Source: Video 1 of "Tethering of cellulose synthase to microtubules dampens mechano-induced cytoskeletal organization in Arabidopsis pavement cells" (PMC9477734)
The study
The authors image cellulose synthase complexes (CSCs) and cortical microtubules in epidermal pavement cells of Arabidopsis cotyledons during early development, and test how the two relate to each other, to cell shape and to mechanical stress.

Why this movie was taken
It illustrates the imaging and spot-detection method. One cell is shown, outlined in yellow. Rows: microtubules (mCHERRY-TUA5, magenta); cellulose synthases (GFP-CESA3, green); CSC foci picked out by software and redrawn as green spots. Left column: single frames projected from the cell surface. Right column: developing average projections, which by their label build up over the frames. GFP-CESA3 also labels Golgi stacks deeper in the cell, which the surface projection is meant to suppress. Spinning disk confocal, 1 min between frames, clock 0 to 15 min. Scale bar 10 µm. Presumably untreated wild type; the cotyledon's age is not stated.

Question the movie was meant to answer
Can CSCs at the plasma membrane be detected individually, and how are they distributed and do they move over time relative to the microtubules?

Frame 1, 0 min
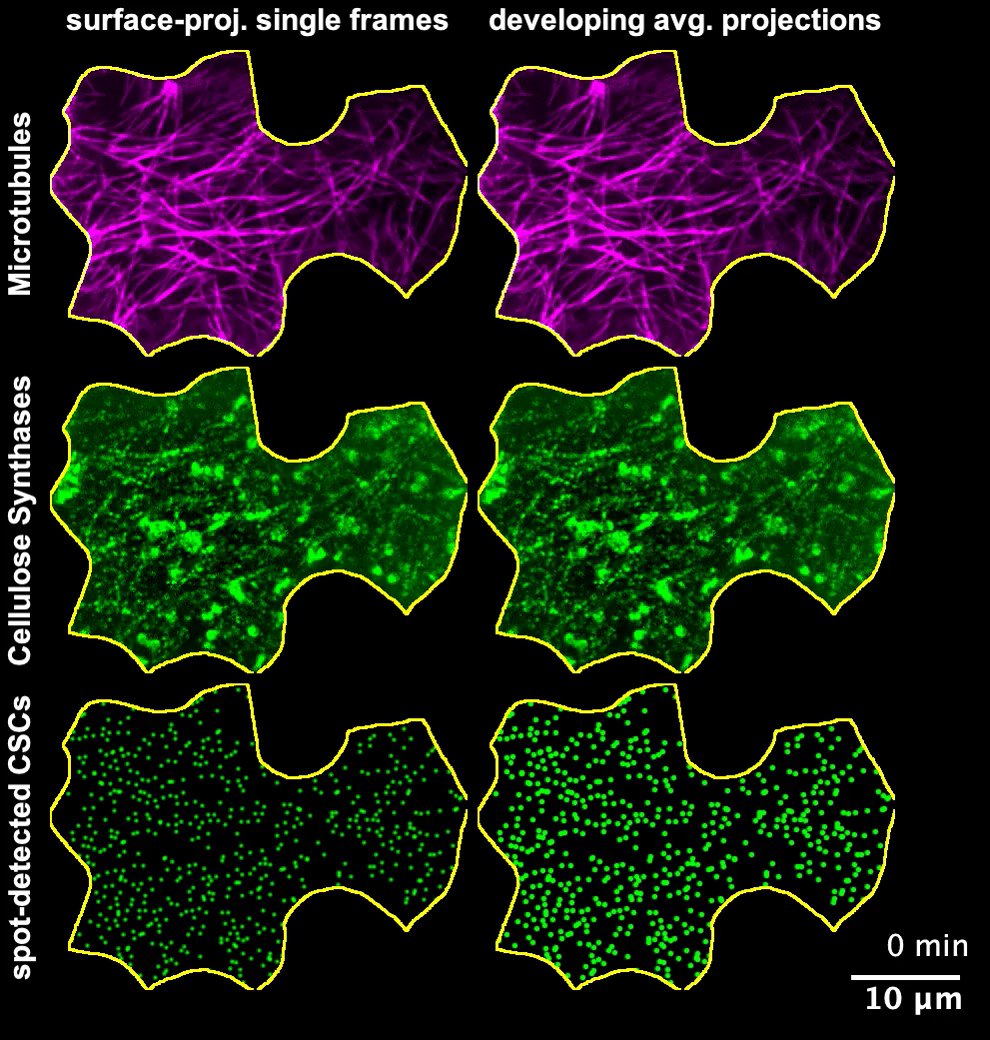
This young pavement cell is building its outer wall, using cortical microtubules and cellulose synthases at the same membrane. From other work, CSCs are assembled in the Golgi, delivered to the plasma membrane often beside microtubules, and then driven forward by the cellulose they spin from UDP-glucose. Their speed is about 0.19 µm per minute in young cotyledon pavement cells (PMC10043484), slower than the 0.35 µm per minute or so measured in other wild-type seedlings (PMC6161165). The linker CSI1 can hold them on microtubule tracks, so microtubule layout can bias where stiff fibrils are laid and thus how lobes and necks grow. The movie tests whether single CSCs can be followed well enough to see that relationship.

At the start, the TUA5-labelled array is already organized: long bundles cross the broad cell body and run toward the neck, while the narrower lobe holds a sparser, more criss-crossed mesh. CESA3 appears as fine puncta, probably membrane CSCs, some lined up in rows roughly parallel to the body's bundles. The much larger bright bodies, about 1 to 1.5 µm across, are probably Golgi stacks or small groups of them showing through; detected foci are only about half as dense over them, so they probably hide CSCs. About 500 foci, roughly 0.7 per µm², occupy both body and lobe, close to the 0.89 per µm² counted in other cotyledon cells (PMC10043484), so synthesis machinery is not confined to the densest bundles. Movement cannot be judged yet, and the averages still contain only this moment.

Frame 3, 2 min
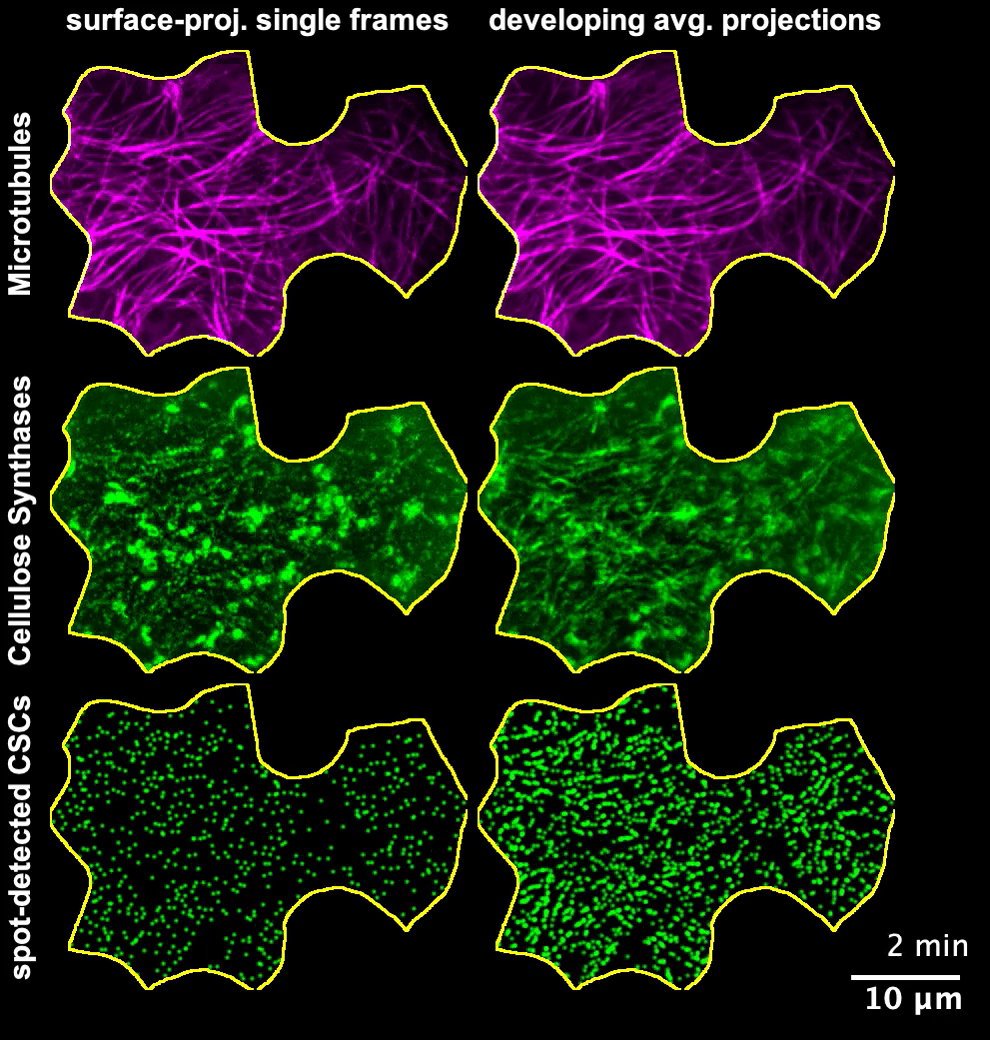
The CSCs are taking short, directed steps, as expected if each one is pushed along the membrane by the cellulose it makes. Between frames, foci shift by about 0.2 µm in 1 min and about 0.4 µm in 2 min, and these steps run along the local microtubules with no matching excess across them, so most dashes are not chance neighbours. With three time points averaged, many CESA3 puncta merge into streaks and foci join into dashes roughly half a micrometre to a micrometre long, of which about 0.5 µm is the width of a drawn spot. Lobe dashes point in more varied directions, like its mesh. Guidance by microtubules is plausible, but a shared direction does not prove it.

The large CESA3 bodies relocate within a minute, too far for membrane CSCs. This supports their being Golgi stacks, probably carried by actin and myosin. A group now lies under the neck, where detected foci thin out, probably masked rather than lost. The main microtubule bundles largely persist while finer ones rearrange, so CSC tracks remain available.

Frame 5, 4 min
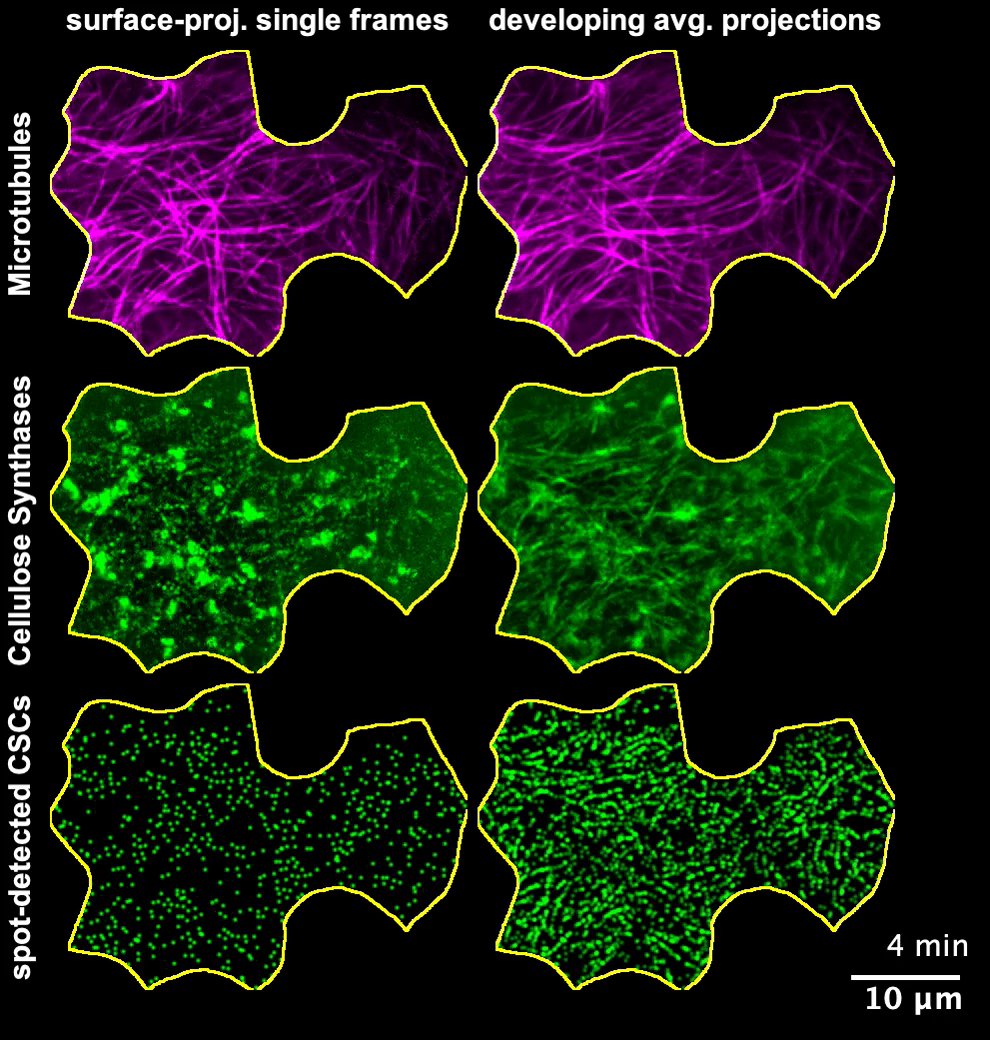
The CSCs keep advancing along the microtubules at about 0.2 µm per minute: the clearest step is still about 0.4 µm over 2 min and lies along the local bundles. With five time points averaged, foci join into more continuous dashes, many about 1 to 1.5 µm long. Travel of about 0.8 µm in 4 min plus a spot width accounts for that length, although neighbouring complexes on one path may merge. In the lower body the dashes fan obliquely toward the cell edge, much like the bundles there.

Golgi traffic backs the masking explanation. The group under the neck has broken up and the neck regains foci, while a new gap opens near the body's outer edge, where a CESA3-bright cluster has gathered. One body near the cell centre has barely moved since the start, though it fades at 4 min. In other work, Golgi stacks can pause beneath cortical microtubules where CSCs are delivered, but no delivery is visible here.

Mid-body microtubules have reorganized into a more tangled, looped network, yet their overall direction there has hardly changed, still close to the line from body to neck. The CSC steps share that direction, so the tangle has not yet offered them a clearly different route.

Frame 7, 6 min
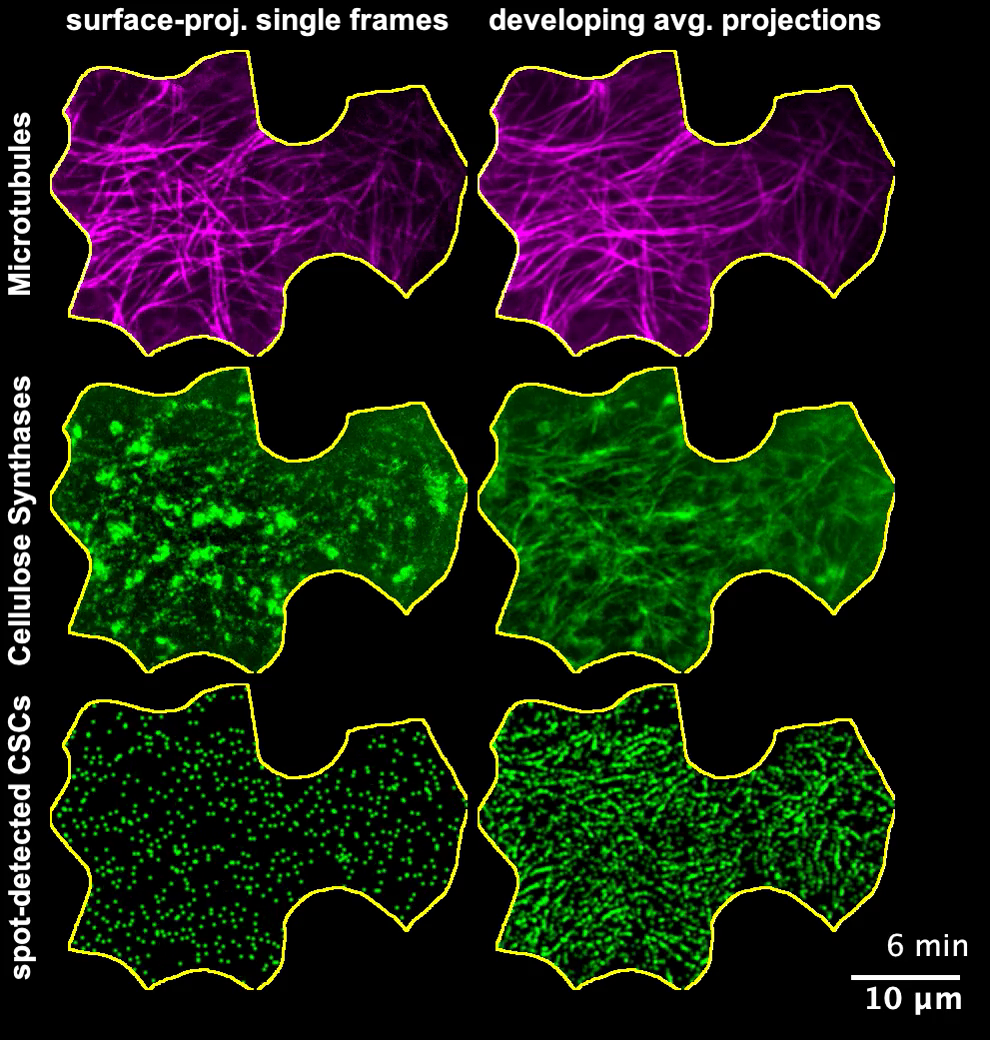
The CSCs are laying down further paths in the directions already set, while the organelles beneath them reshuffle. With seven time points averaged, foci in the upper and lower body join into longer dashed rows; at about 0.2 µm per minute one complex would have travelled about 1.2 µm, so longer rows must join several complexes. Mid-body tracks stay more broken, perhaps because complexes cross there or Golgi stacks mask some of them.

The CESA3-bright cluster near the body's outer edge disperses, and detected foci reappear in the gap there, again favouring masking over CSC loss. Stacks gather near the cell centre by 5 min, then spread into a row toward the neck by 6 min; another group appears at the lobe tip. The central stack that held its place for the first 4 min has faded, so its pause lasted about 4 min, unless other stacks now obscure it.

The mid-body microtubule loop opens over 1 to 2 min into straighter, crossing bundles, so that tangle was transient. A bundle running obliquely between mid-body and the upper corner of the neck is beginning to strengthen. Bundles persist in the upper body, where CSC steps run parallel to them, consistent with guidance by longer-lived tracks.

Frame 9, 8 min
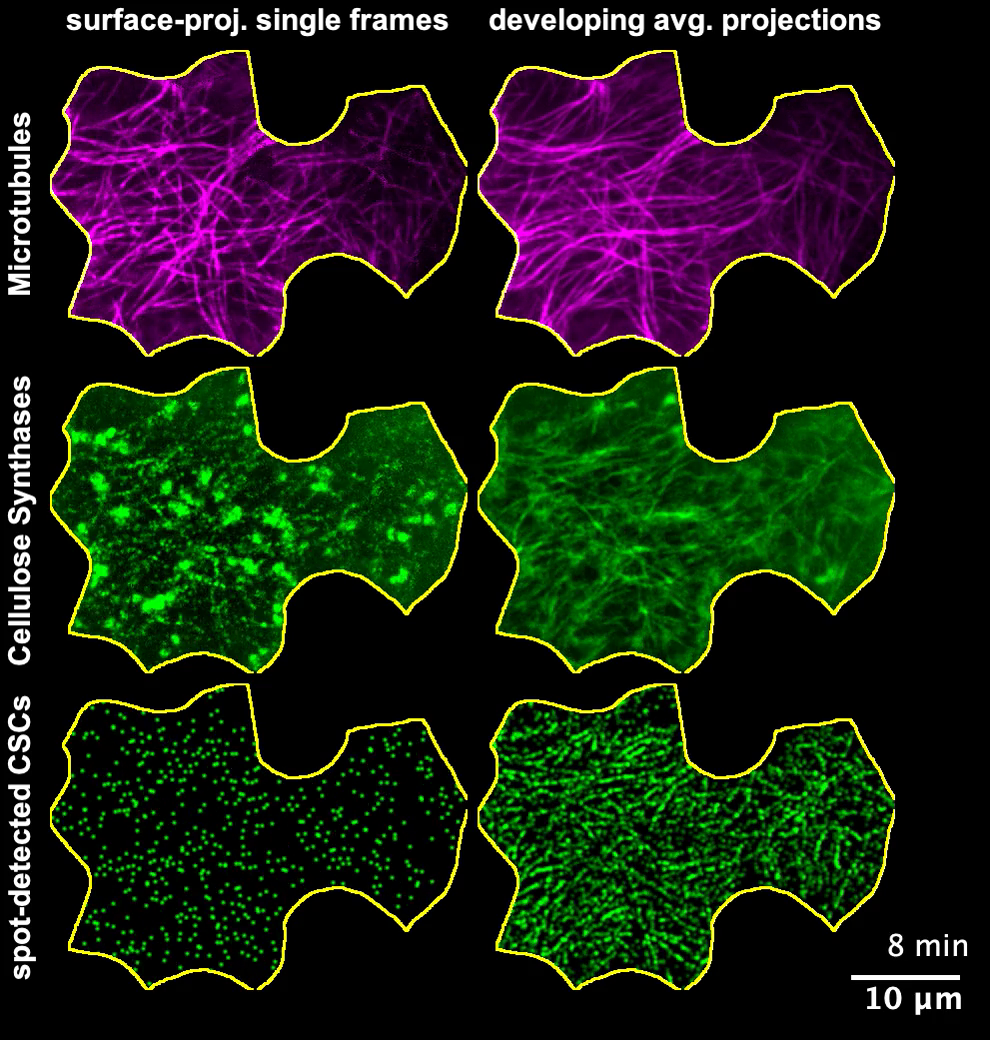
The mid-body microtubules are turning, while the CSCs there still move in the old direction. Between 6 and 8 min the array swings toward a prominent oblique bundle that climbs to the upper corner of the neck, from about 10 to about 25° off the line between body and neck. CSC steps over the same 2 min still point at about 16°. Complexes already moving may be carried on by the cellulose they are making before any change of track reaches them. Upper-body bundles persist, and CSC steps there stay parallel to them.

With nine time points averaged, foci trace the same oblique fans in the lower body and the same mixed directions in the lobe. At about 0.2 µm per minute one complex would have covered about 1.6 µm, but rows now touch and cross, so dash length is a poor measure of one complex's path.

The central row of stacks stays together at 7 min, then breaks into scattered bodies by 8 min. A short, bright streak in the CESA3 average lies where that row sat and where a stack paused for the first 4 min, so it is probably largely Golgi signal rather than a busy CSC path. A stack near the lobe's lower corner has stayed roughly in place since 5 min, a possible pause.

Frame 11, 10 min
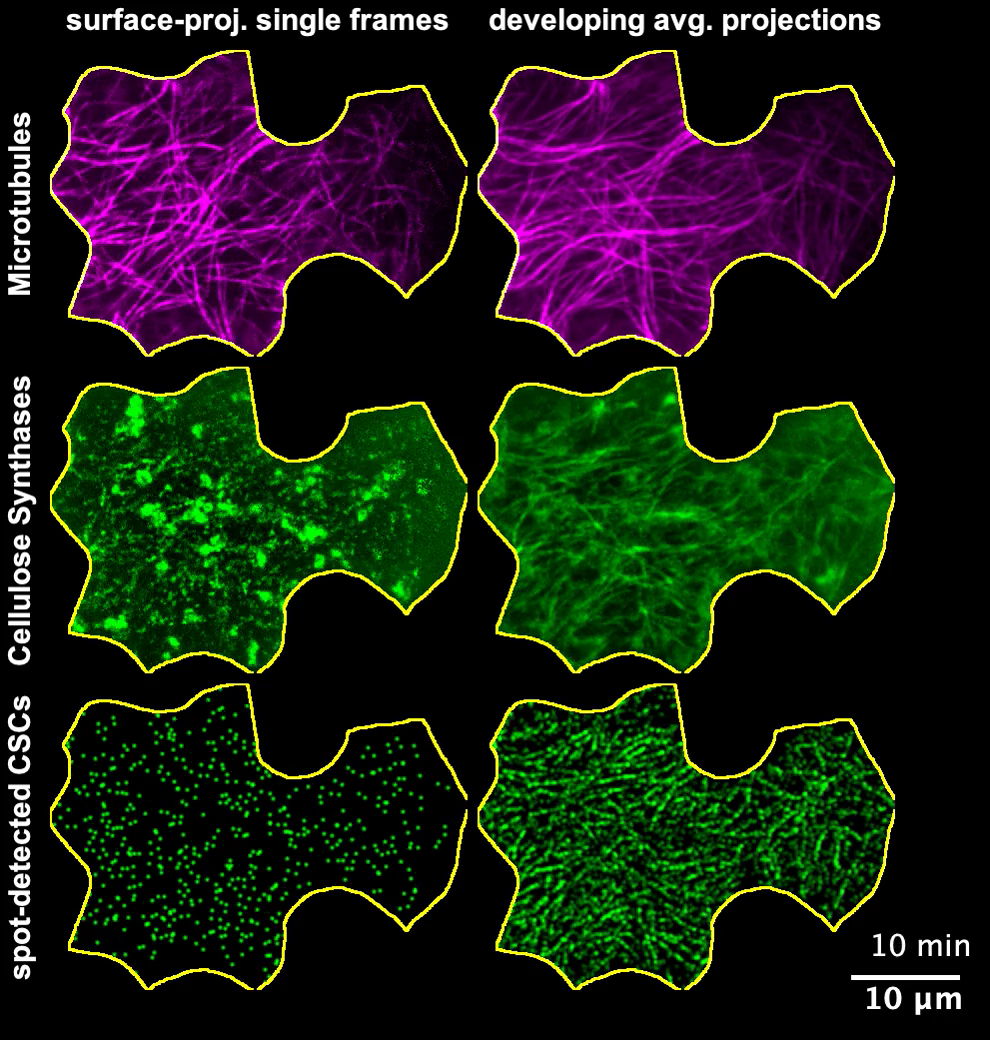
The microtubule array in mid-body has now turned ahead of the CSCs. The oblique bundle keeps strengthening through 10 min and the array lies about 30° off the line between body and neck, so this is more durable than the earlier loop. CSC steps between 8 and 10 min still point at about 11°, close to their first direction. Either complexes have not yet been redirected, or too few have followed the new track. Elsewhere, averaged CESA3 streaks and foci keep their oblique fans in the lower body and their mixed directions in the lobe. At about 0.2 µm per minute one complex would have travelled about 2 µm since the start, long enough for several to overlap on one path.

A second, steeper bundle is starting to grow from the indentation on the body's upper edge toward mid-body.

Golgi stacks regroup into an upper-body cluster, which barely marks the average, and another at the neck. The stack near the lobe's lower corner has shifted toward the corner, ending a pause of about 4 min. Detected foci in the outer lobe have fallen to about half their density at 3 to 4 min although few stacks lie there; microtubule signal there has also dropped by about a third while the body's has not, so that surface is probably leaving focus, and masking does not explain every gap.

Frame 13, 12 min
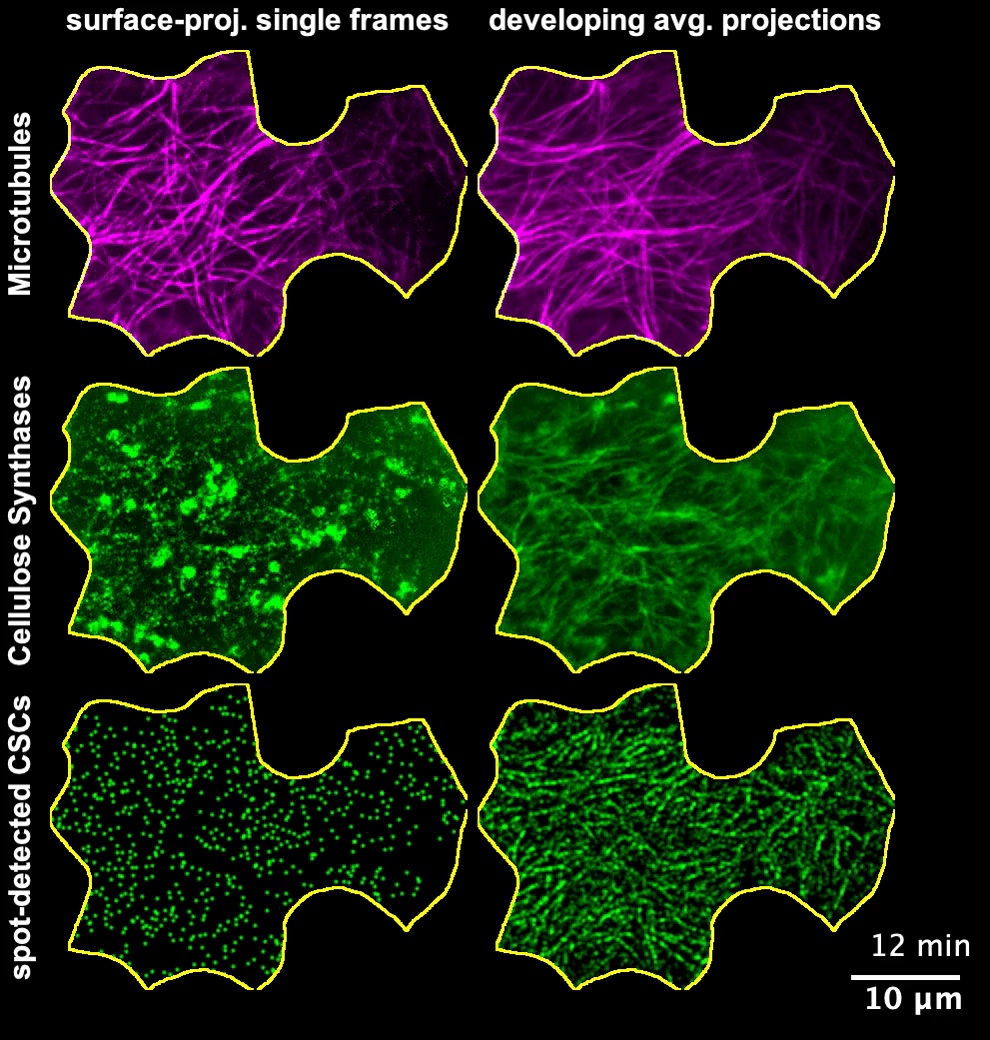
The CSCs in mid-body show the first sign of following the turned microtubules. Their steps between 10 and 12 min point at about 20° off the line between body and neck, up from about 11 to 16° in the preceding minutes, while the microtubules lie at about 33°. The running average hides this: averaged CESA3 streaks and foci look almost the same as at 10 min, because most of their frames come from before the turn. A complex moving at about 0.2 µm per minute has covered only about 2.4 µm so far, so a change of path takes minutes to show.

The mid-body oblique microtubule bundle reaches continuously to the upper side of the neck and is now at its strongest, so this track has been reinforced while finer microtubules around it rearrange. The steeper bundle from the upper-edge indentation has become continuous through the upper body since 11 min. CESA3 puncta form a row through the lower mid-body toward the neck; they may be CSCs sharing a path, though some could be small Golgi or vesicle bodies.

The upper-body Golgi cluster disperses, while stacks gather in the centre, at the neck and along the lower body edge. Some foci return to the outer lobe, beside grainy CESA3 patches, so some may be Golgi signal. TUA5 remains weak across much of the lobe, which keeps loss of focus plausible.

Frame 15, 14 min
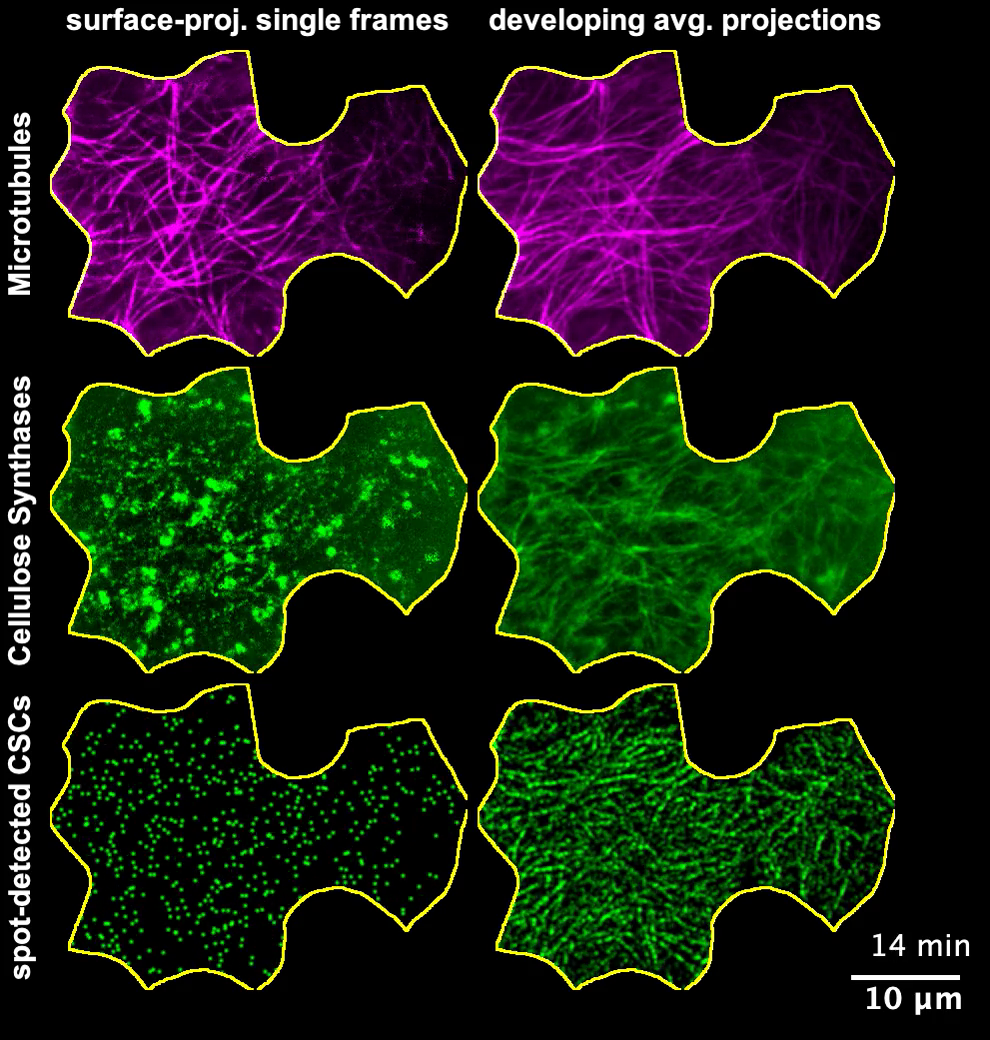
The CSCs in mid-body have now turned to match the microtubules. Steps between 11 and 14 min point at about 28 to 29° off the line between body and neck, close to the array's 32 to 35°, whereas they held at about 10 to 15° for most of the first 10 min. The microtubules made this turn between 7 and 10 min, so the CSCs followed roughly 3 min later. That order is what guidance by the new track predicts, through redirected complexes, newly delivered ones, or both; this movie cannot separate them. The running averages of CESA3 and foci hardly change, because older paths dominate them.

The oblique bundle weakens by 14 min and its lower part becomes tangled, but its path to the upper corner of the neck can still be traced. The steeper bundle from the upper-edge indentation now runs on into the centre, so two long tracks meet there.

The neck's Golgi group thins, stacks collect in the lower body, and the central cluster persists but spreads out. In the lobe, grainy patches appear about a micrometre apart in CESA3 and TUA5. Because Golgi stacks should not carry tubulin label, this suggests a surface-projection fault, weakening my Golgi reading of similar patches.

